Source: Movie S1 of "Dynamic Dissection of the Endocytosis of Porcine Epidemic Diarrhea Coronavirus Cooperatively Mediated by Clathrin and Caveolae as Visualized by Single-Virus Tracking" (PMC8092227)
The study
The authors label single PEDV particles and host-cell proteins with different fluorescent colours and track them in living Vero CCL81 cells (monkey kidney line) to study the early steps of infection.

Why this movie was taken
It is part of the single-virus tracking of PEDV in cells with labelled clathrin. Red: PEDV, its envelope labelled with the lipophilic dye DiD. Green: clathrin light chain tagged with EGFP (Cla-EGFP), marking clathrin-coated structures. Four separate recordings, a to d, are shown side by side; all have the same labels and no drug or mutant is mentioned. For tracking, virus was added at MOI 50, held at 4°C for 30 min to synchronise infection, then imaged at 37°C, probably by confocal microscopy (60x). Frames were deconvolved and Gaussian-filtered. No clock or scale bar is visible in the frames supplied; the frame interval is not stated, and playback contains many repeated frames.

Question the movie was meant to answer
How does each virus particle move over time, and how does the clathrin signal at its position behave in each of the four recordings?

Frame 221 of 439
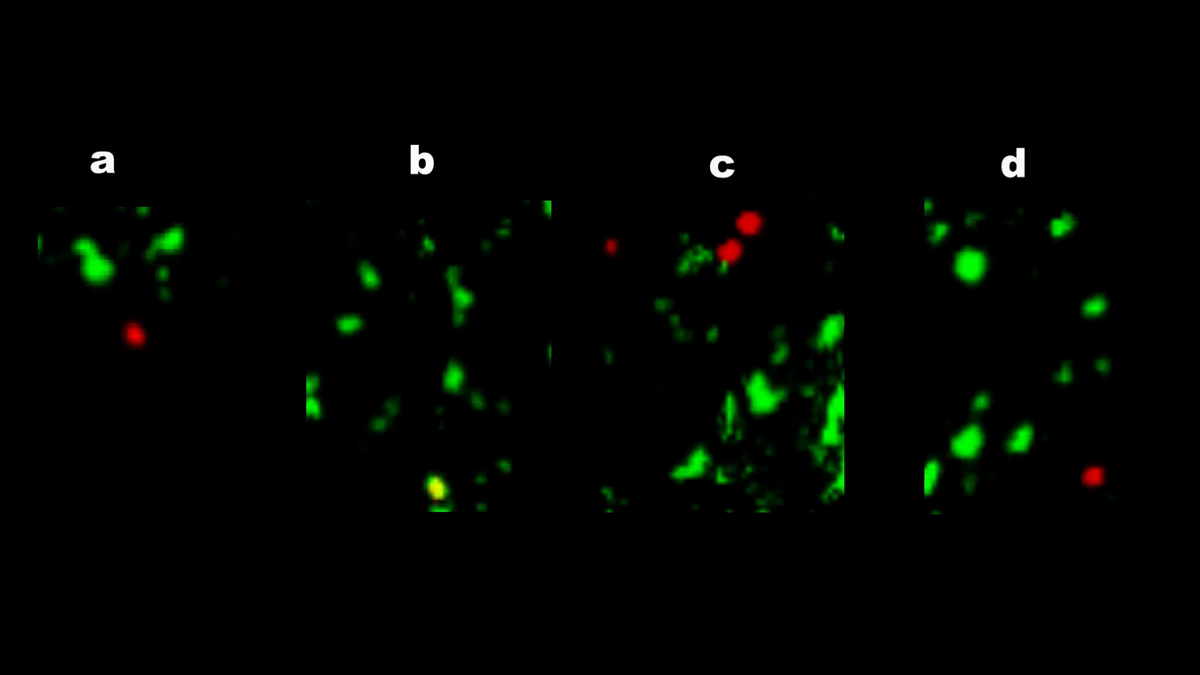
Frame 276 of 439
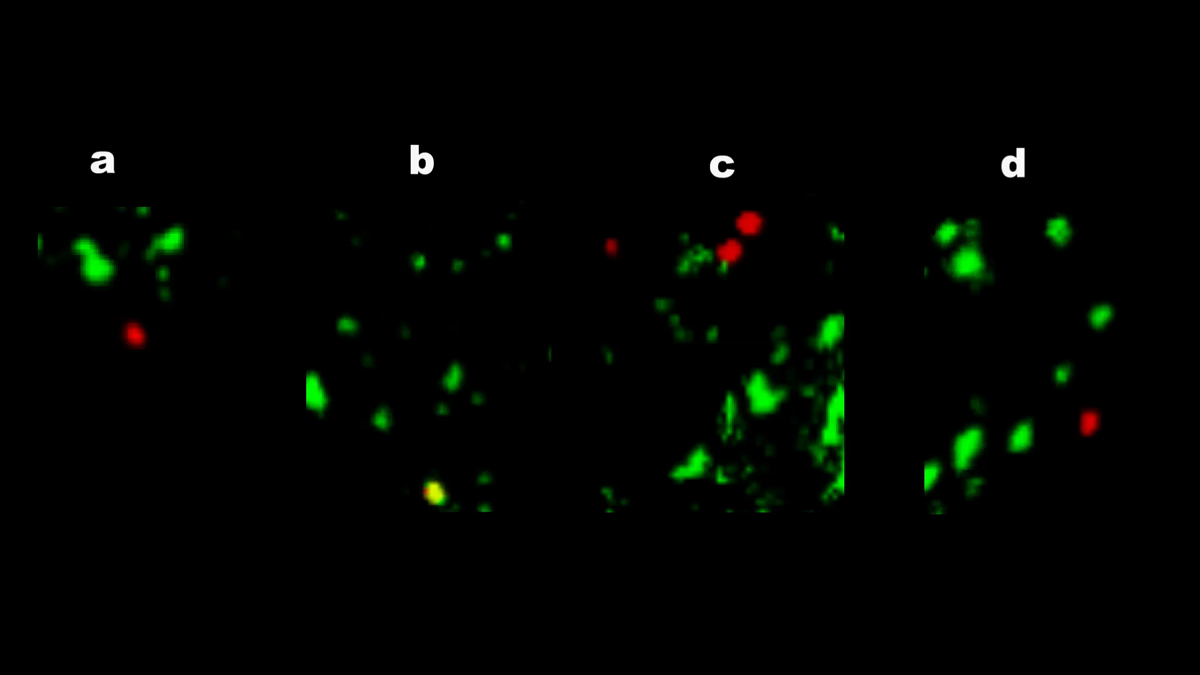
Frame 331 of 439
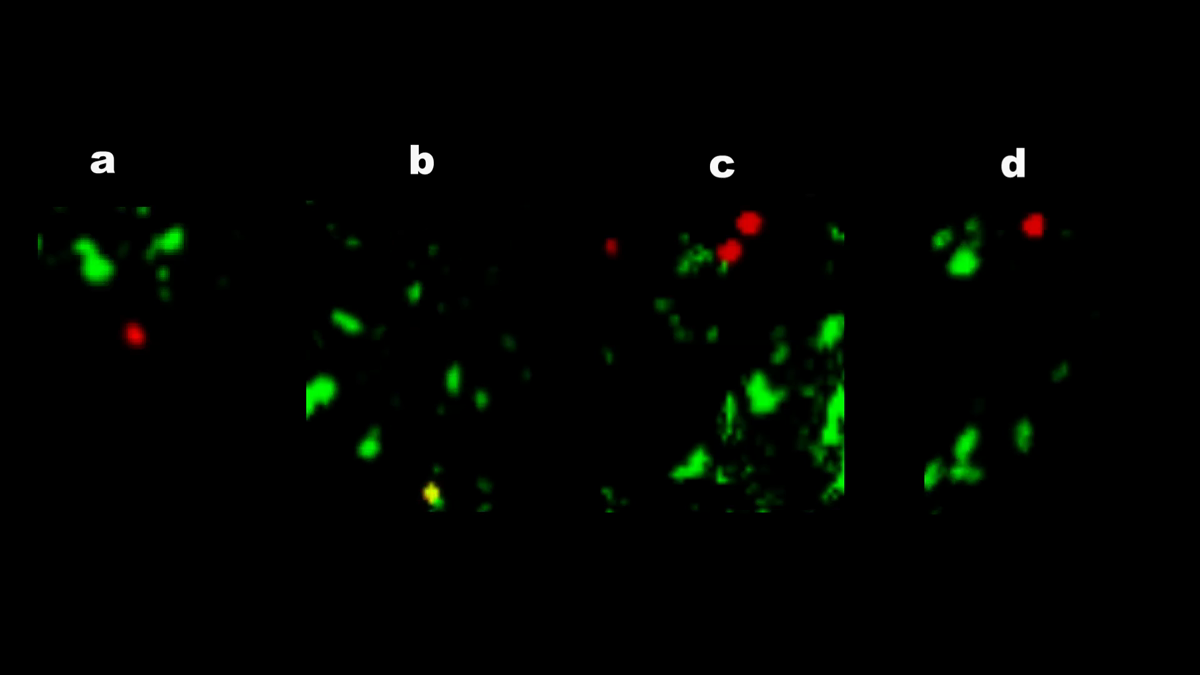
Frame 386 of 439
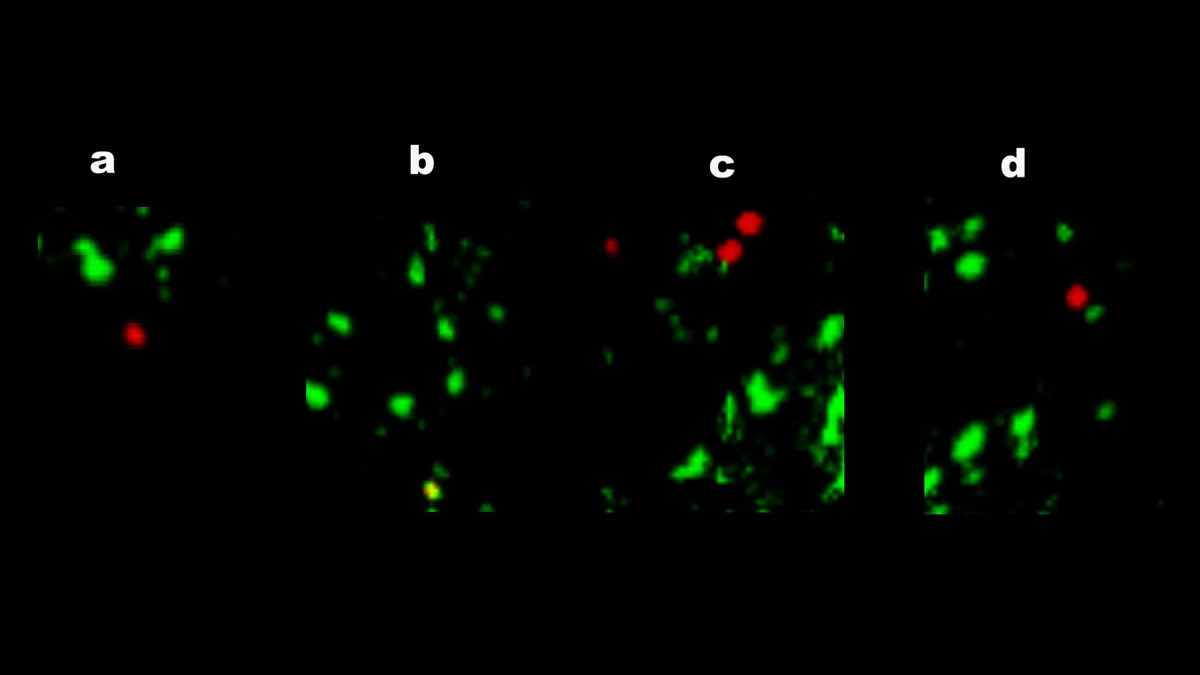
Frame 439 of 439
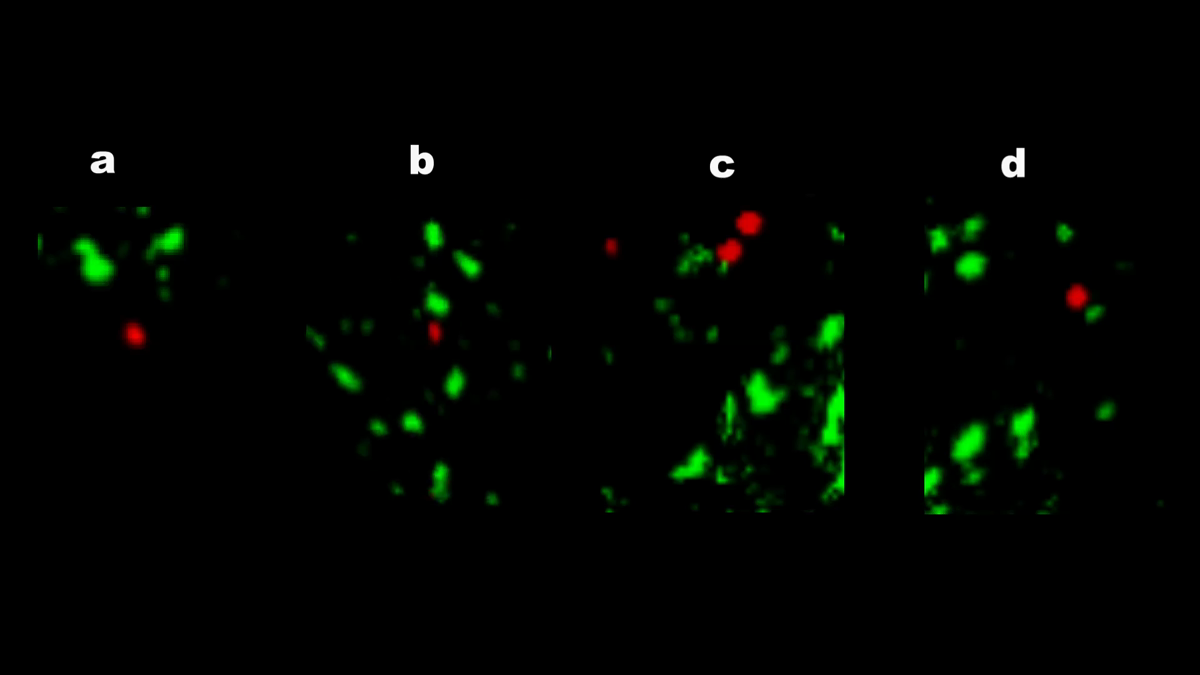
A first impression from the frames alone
Uncoated virus shuttles between two fixed clathrin-bearing sites. Seen: after crossing the cell, particle d reverses from beside the far cluster and swings between two places. At 338 and 363 it touches one small clathrin spot. At 351 and 376 it lies beside a second, about three to four particle widths away. Both spots keep nearly the same positions in many earlier frames, so they were there before the virus arrived. They dim or vanish around 301-331 as it passes and then return to the same places. The notes describe one revisited site; a second at the other end of the shuttle suggests a path linking two stations. Inference: an uncoated vesicle on one track may repeatedly probe fixed clathrin-bearing endosomes (kiss-and-run contacts), or a tether may limit its range. Only about two visits per site are seen, so coincidence is possible.

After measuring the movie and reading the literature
Virus wanders back and forth; two-stop shuttle unproven
After crossing the cell, one labelled coronavirus particle moves back and forth and comes to the edge of one faint clathrin spot three times, but it makes no turn at the supposed second spot, and one short track cannot tell repeated docking from chance.

The two-station shuttle fails on what the track shows: none of its five sharp turns is at the second clathrin spot. The chance tests do not favour clathrin stations either, but they are weak. A simulated shuttle of the same length is detected 46% of the time jointly, 40% at the first spot and never at the second. Everything below concerns one particle in one recording.

The particle is one of the authors' examples of PEDV entering without a clathrin-coated pit. The panel holds 76 unique images and is frozen after frame 376. I tracked the virus in each one.

The reversal is real. After its farthest point beside the large clathrin cluster at 326-331, the virus returns and wanders in a small region until recording stops. It comes to the edge of the upper spot three times, at 311-316, 336 and 361, and a little green appears in its core each time. This is seen in projection; depth and true contact are untested.

The reader's stills missed the image at 346, where the virus turns sharply 48 pixels from the lower spot. It is within 23 pixels of that spot at 351, when the spot has almost vanished, and at 376, when the recording ends.

Closeness to clathrin over the whole track gives p=0.21. Spot 1 alone gives 0.18, both spots jointly 0.15, turns at either spot 0.48 and core green 0.16. The number of returns to one place gives p=0.08 at one radius but 0.18-0.97 at larger ones. The spot-1 measures lean towards contact without establishing it.

The spots do dim, but before the virus arrives, when it is 77-160 pixels away. They lose more than most other spots, so a general brightness change is not enough. A local change of focus or cell shape is possible and untested.

The best explanation is ordinary bidirectional transport. That is inference, because neither microtubules nor endosomes are labelled. The nearest paper opened reports PEDV in Vero cells reversing along the same or different microtubules; another reports return movements in 9 of 60 particles. A survey of three other movies showed no evident clathrin shuttle but could not test it.

Fig. S1I-J already plots this zigzag and its velocity peaks; I found no discussion of it in the passages read. What is left is possible repeated docking at one clathrin-bearing site, on three approaches by one particle. I score it low.

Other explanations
1. Repeated docking or kiss-and-run at spot 1, or at an unlabelled endosome or track crossing beside it (about 17%). For: 3 approaches, core green each time, two of them lasting 2 or more images, sharp turns at 316 and 361. Against: p=0.15-0.28 in the spot-1 tests, site picked afterwards, projection only, no endosome marker.
2. Two-station shuttle (about 4%). For: passes of 23 px from spot 2 at 351 and 376. Against: 0 of 5 sharp turns at spot 2; far turn 48 px away; spot 2 nearly absent at 351. The statistical test of spot 2 has no power, so this rests on the geometry.
3. Tether or confinement (about 5%). The late track stays in about 60 x 77 px; 14 positions cannot separate this from slow reversals.
4. Mis-linking of different virions (about 4%). For: steps up to 54 px and a second small red object at 346 (1067,323). Against: one object of similar peak brightness in every other image; but peak red is near saturation, so brightness is a weak identity test.
5. Dimming started by the virus arriving: excluded by timing. A local change of focus or cell shape fits better but is untested, and the stronger loss at spots 1 and 2 than elsewhere is unexplained.

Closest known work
Nearest: PMC7872075 (opened by keyword passages; PEDV in Vero cells): five transport types including bidirectional movement on the same and on different microtubules. Same: back-and-forth PEDV. Differs: microtubule and motor labels, no clathrin. Left as new: only three approaches of one particle to one clathrin spot, not above chance.
PMC6362069 (opened by passages): return movements in 9/60 PEDV in Vero cells, about 0.04 um/s. Same: returns. Differs: much slower, no clathrin label.
PMC9359993 (opened by passages): kiss-and-run of Rab5 vesicles on SNX1 endosomes in worms and HeLa. Same: the proposed kind of contact. Differs: labelled partners, no virus.
PMC2592694 (dengue; abstract only, not opened): capture by pre-existing clathrin pits at the surface. Differs: before entry.

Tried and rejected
Two-station shuttle: rejected on geometry, 0 of 5 sharp turns at spot 2; the spot-2 chance test alone would not do it (0% power). Virus-caused dimming: rejected on timing. Whole-field dimming as the full cause: rejected, spots 1 and 2 lose far more than most others. Revisit statistic: p=0.08 at 10 px is not robust, 0.18-0.97 at 12-20 px. Misregistration: unlikely, about 3 px in panel b. Repeated frames as dwelling: removed with unique images. Physical scale: Fig. S1I axes and the S1G scale bar differ by roughly 1.6-fold by eye, so pixels are used. Not possible here: endosome or microtubule labels, depth, more long tracks. Limited searches found no uncoated virus shuttling between clathrin sites.

